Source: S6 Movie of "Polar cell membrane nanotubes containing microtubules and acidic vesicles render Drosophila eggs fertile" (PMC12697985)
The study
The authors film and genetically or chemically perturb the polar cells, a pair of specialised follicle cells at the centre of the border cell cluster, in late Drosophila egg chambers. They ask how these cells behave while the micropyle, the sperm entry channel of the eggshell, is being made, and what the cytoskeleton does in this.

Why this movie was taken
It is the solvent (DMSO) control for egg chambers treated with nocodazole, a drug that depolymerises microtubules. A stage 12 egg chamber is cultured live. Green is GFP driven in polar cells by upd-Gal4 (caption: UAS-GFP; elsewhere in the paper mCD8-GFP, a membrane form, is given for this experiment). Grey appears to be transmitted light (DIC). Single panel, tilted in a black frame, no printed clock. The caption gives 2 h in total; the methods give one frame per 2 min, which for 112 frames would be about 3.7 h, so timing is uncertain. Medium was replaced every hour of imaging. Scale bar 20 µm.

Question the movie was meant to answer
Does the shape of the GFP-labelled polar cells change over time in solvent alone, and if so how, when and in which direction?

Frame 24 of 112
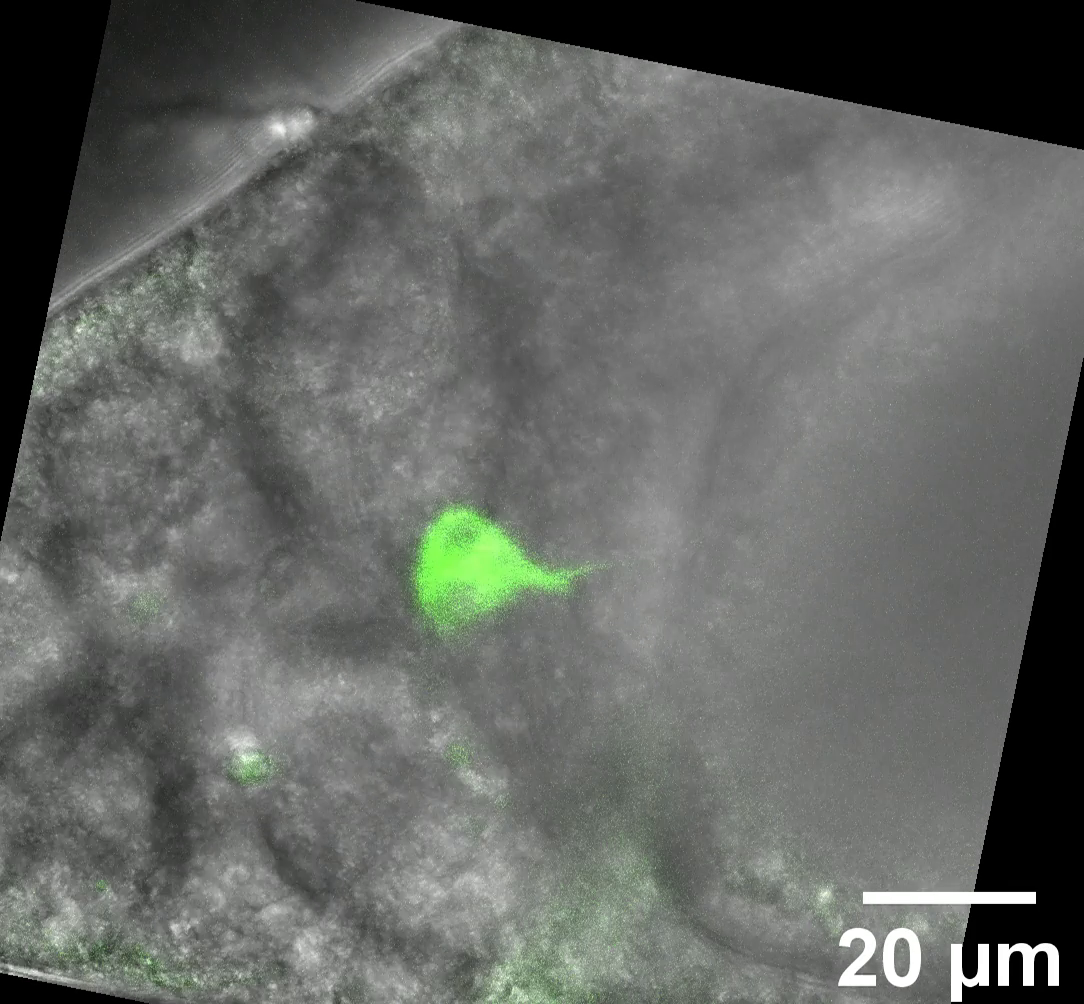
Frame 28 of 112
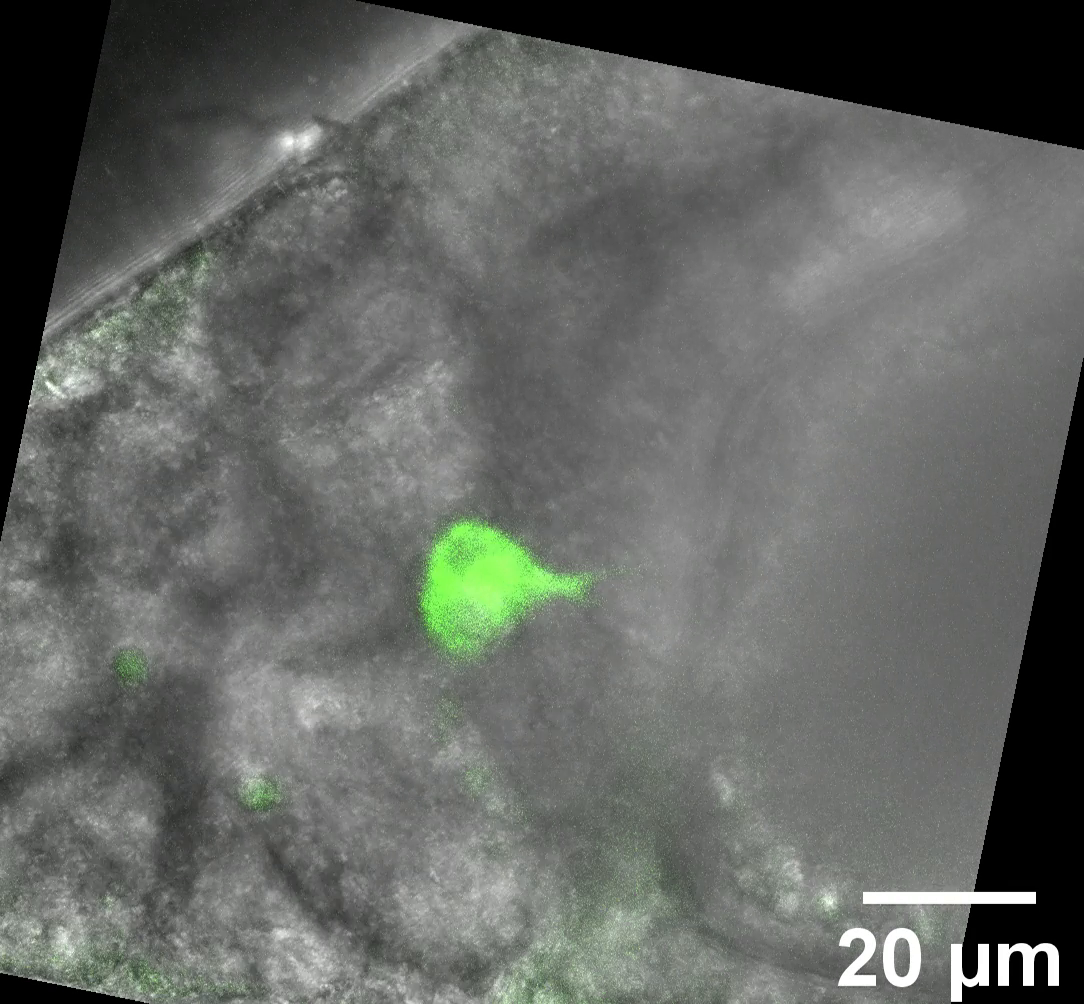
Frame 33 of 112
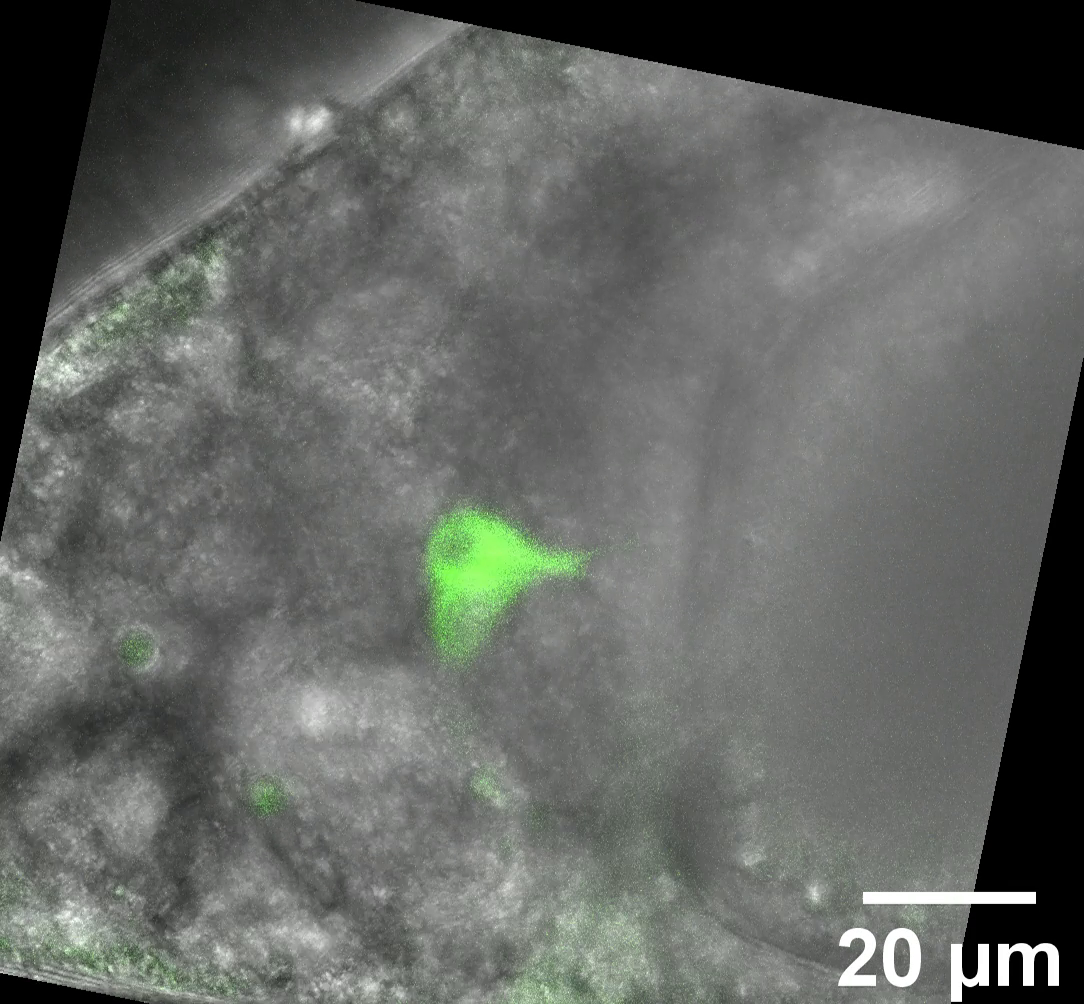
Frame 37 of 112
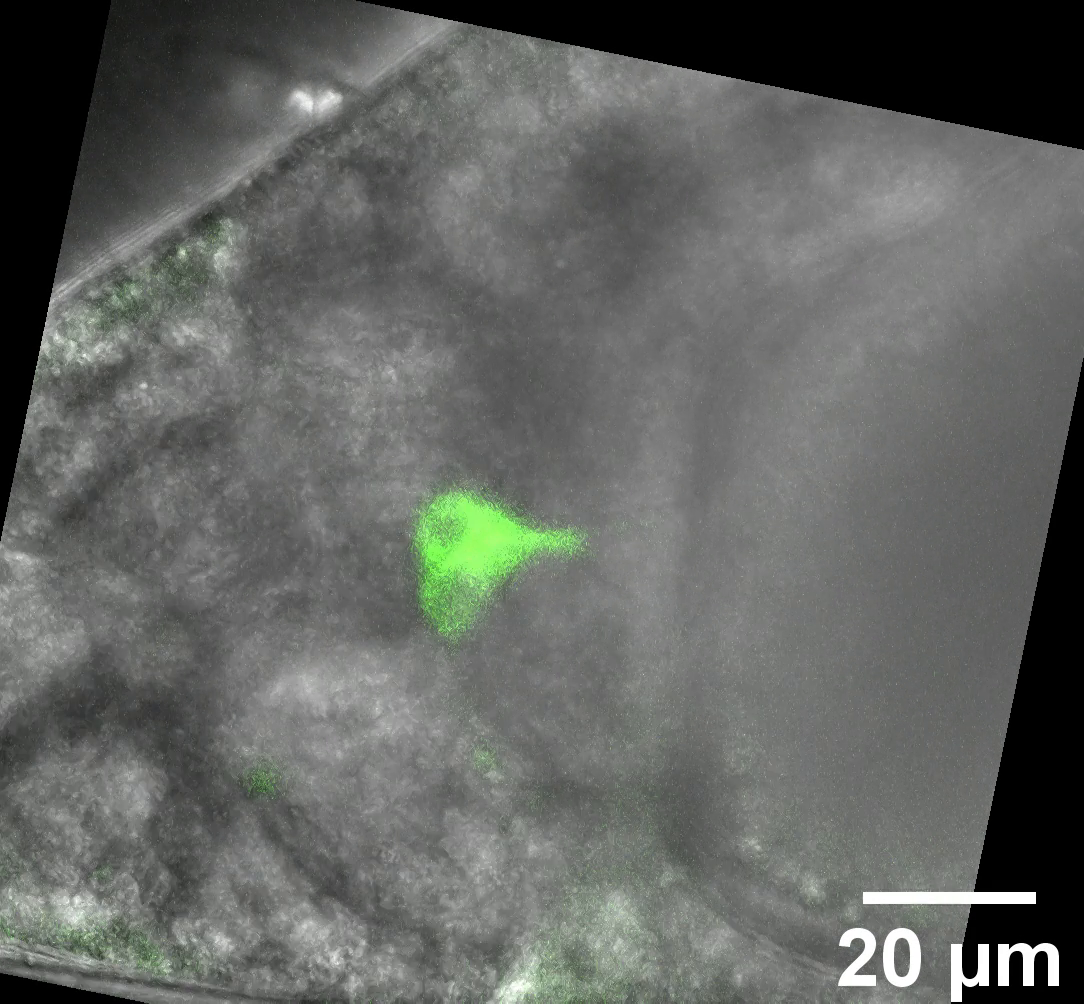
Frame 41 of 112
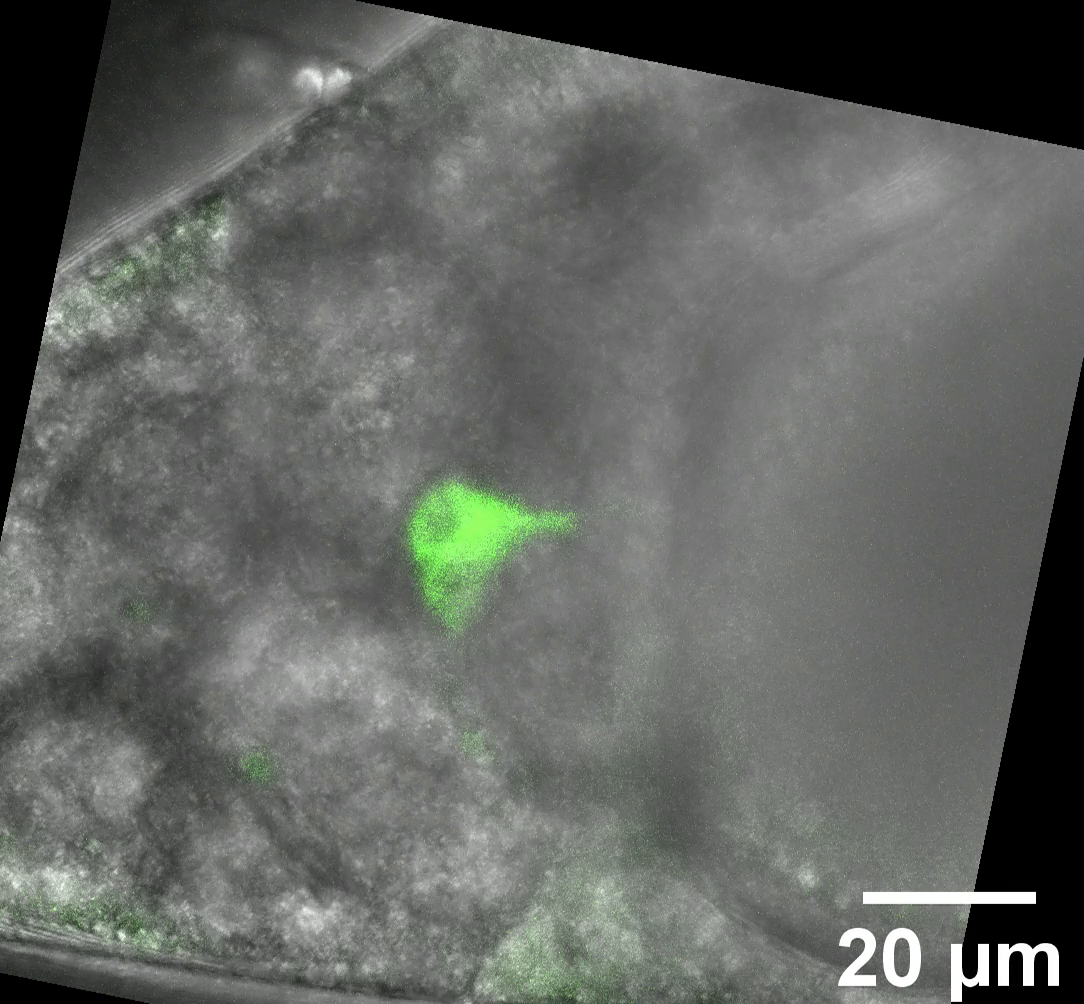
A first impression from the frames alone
A faint, long-lived strand runs ahead of the thick polar cell process toward the oocyte. Seen: a thin, dim extension recurs along one line ahead of the blunt process from about frame 20, reaches close to the oocyte front in the middle of the movie, and can hardly be followed after about frame 65. Inference: the polar cells may lay down a slender pioneer protrusion that is filled later, or hold a tether at the future channel, so the bright outline would understate their real reach. The late shaft lengthens after the strand fades, which would fit filling of an existing path, but loss of focus explains the fading equally well.

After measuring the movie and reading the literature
Hair-thin strands extend beyond polar cells' thick process
In a cultured fly egg chamber, a faint hair-like extension of the polar cells reaches several micrometres past their blunt main process toward the egg cell and is then lost from view; the main process later lengthens in a different direction, so there is no sign that the strand is a guide that gets filled in.

Polar cells send a process toward the oocyte that helps open the sperm channel. The first reader saw a faint strand ahead of the blunt process in the solvent control and suggested a pioneer path that is filled later.

What cannot be tested here comes first: there is one focal plane, so withdrawal of the strand cannot be told from loss of focus, and a tether or sensing role cannot be tested.

The strand itself is real. With the grey signal removed and frames aligned on the blunt tip, a thin green line leaves the tip's upper corner. Its signal exceeds random boxes in 47 of 47 frames from 17 to 63 and 9 of 9 from 64 to 72, but in only 6 of 40 afterwards; 8 of 16 early frames are weakly positive too, so its start is not sharp. It reaches about 5-8 um beyond the tip, close to the DIC edge facing the oocyte in frames 50-63. Contact is not shown. A short spur at the lower corner suggests a second strand.

It appears in 2 of the 5 other movies opened: untreated S2 and S7 at 66 uM nocodazole. S8 at 132 uM shows none, but also no shaft for most of the movie. S3 and S10 are too coarse.

Is the strand filled later? The order fits: strand first, then the shaft lengthens from about 6.4 to 10.9 um. The direction does not, in 3 of 3 movies. Here the strand points about 10 degrees up and the later shaft 11-15 degrees down, while the oocyte front hardly turned. In S2 they differ by about 40 degrees. In S7 the process later follows another DIC line, although its first strand lies within about 25 degrees of it. Because the tissue moved, an overlapping path is not excluded.

The nearest paper is the source. It reports two stable thin protrusions in late stage 11 and a thicker one later, 'probably due to the merger' of the thin ones. Fig 4 uses this movie and plots only one length; Figs 1, 3, 10 and S3, S5, S6 mark no strand ahead of the process. Left as new is that thin strands coexist with, outrun and diverge from the thick process. That sits poorly with simple merger, but rests on three egg chambers. Five searches found no other account. The finding is genuine but mostly a known feature; z-stacks from stage 11 to 13 would separate merger, filling and withdrawal.

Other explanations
1. Pioneer path later filled (0.15). For: strand first, lengthening later. Against: direction, 3 of 3 movies, with the limits above.
2. Out-of-focus blur of the shaft (0.05). Against: off the shaft axis, narrow, clearest when the shaft is sharpest (FWHM 2.3-2.6 um).
3. Autofluorescence or a DIC cell boundary (0.05). Against: green excess only; origin stays at the tip as the cluster drifts. Diffuse green patches exist elsewhere but are broad and unattached.
4. Compression or display artefact (under 0.05). Against: 56 consecutive frames above chance and two other movies.
5. Disappearance is focus loss rather than withdrawal (0.5). For: shaft signal and sharpness and DIC contrast fall together. Against: the shaft stays readable. Undecided.

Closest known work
PMC12697985 (opened, source) is nearest. Same: thin polar cell protrusions toward the oocyte before the thick one. Left as new: they coexist with and outrun the thick process at stage 12, and diverge from it (3 egg chambers). It cites Margaritis 1984 for a thin process forming the canal (not opened).
PMC10112906 (opened, targeted passages): live centripetal migration; words searched found nothing on polar cell processes.
PMC6888727, PMC5565369 (titles and abstracts only): cytonemes, thin signalling extensions in other tissues. Five searches found no other paper on polar cell protrusions.

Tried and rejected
Blur, autofluorescence and bleaching as full explanations. Tip registration in S3 and S10 was unstable or merged, so not counted. Strand angles in frames 49-56 (32 deg) and 65-72 (24 deg) from the line fit are unreliable; the sector test gives 18 deg in most frames. In a check the high values after about frame 84 in S6 are the dim shaft itself (threshold too high), and the steady 78 deg in S8 is the cell body edge; neither is a strand. S2 keeps a weak signal at 54-78 deg after frame 24, so its end is not sharp. Microtubule dependence untestable: S7 strands are present from frame 1 and fade while focus and position change, and S8 has no shaft for most of the movie. Frame interval unresolved, so results are in frames.

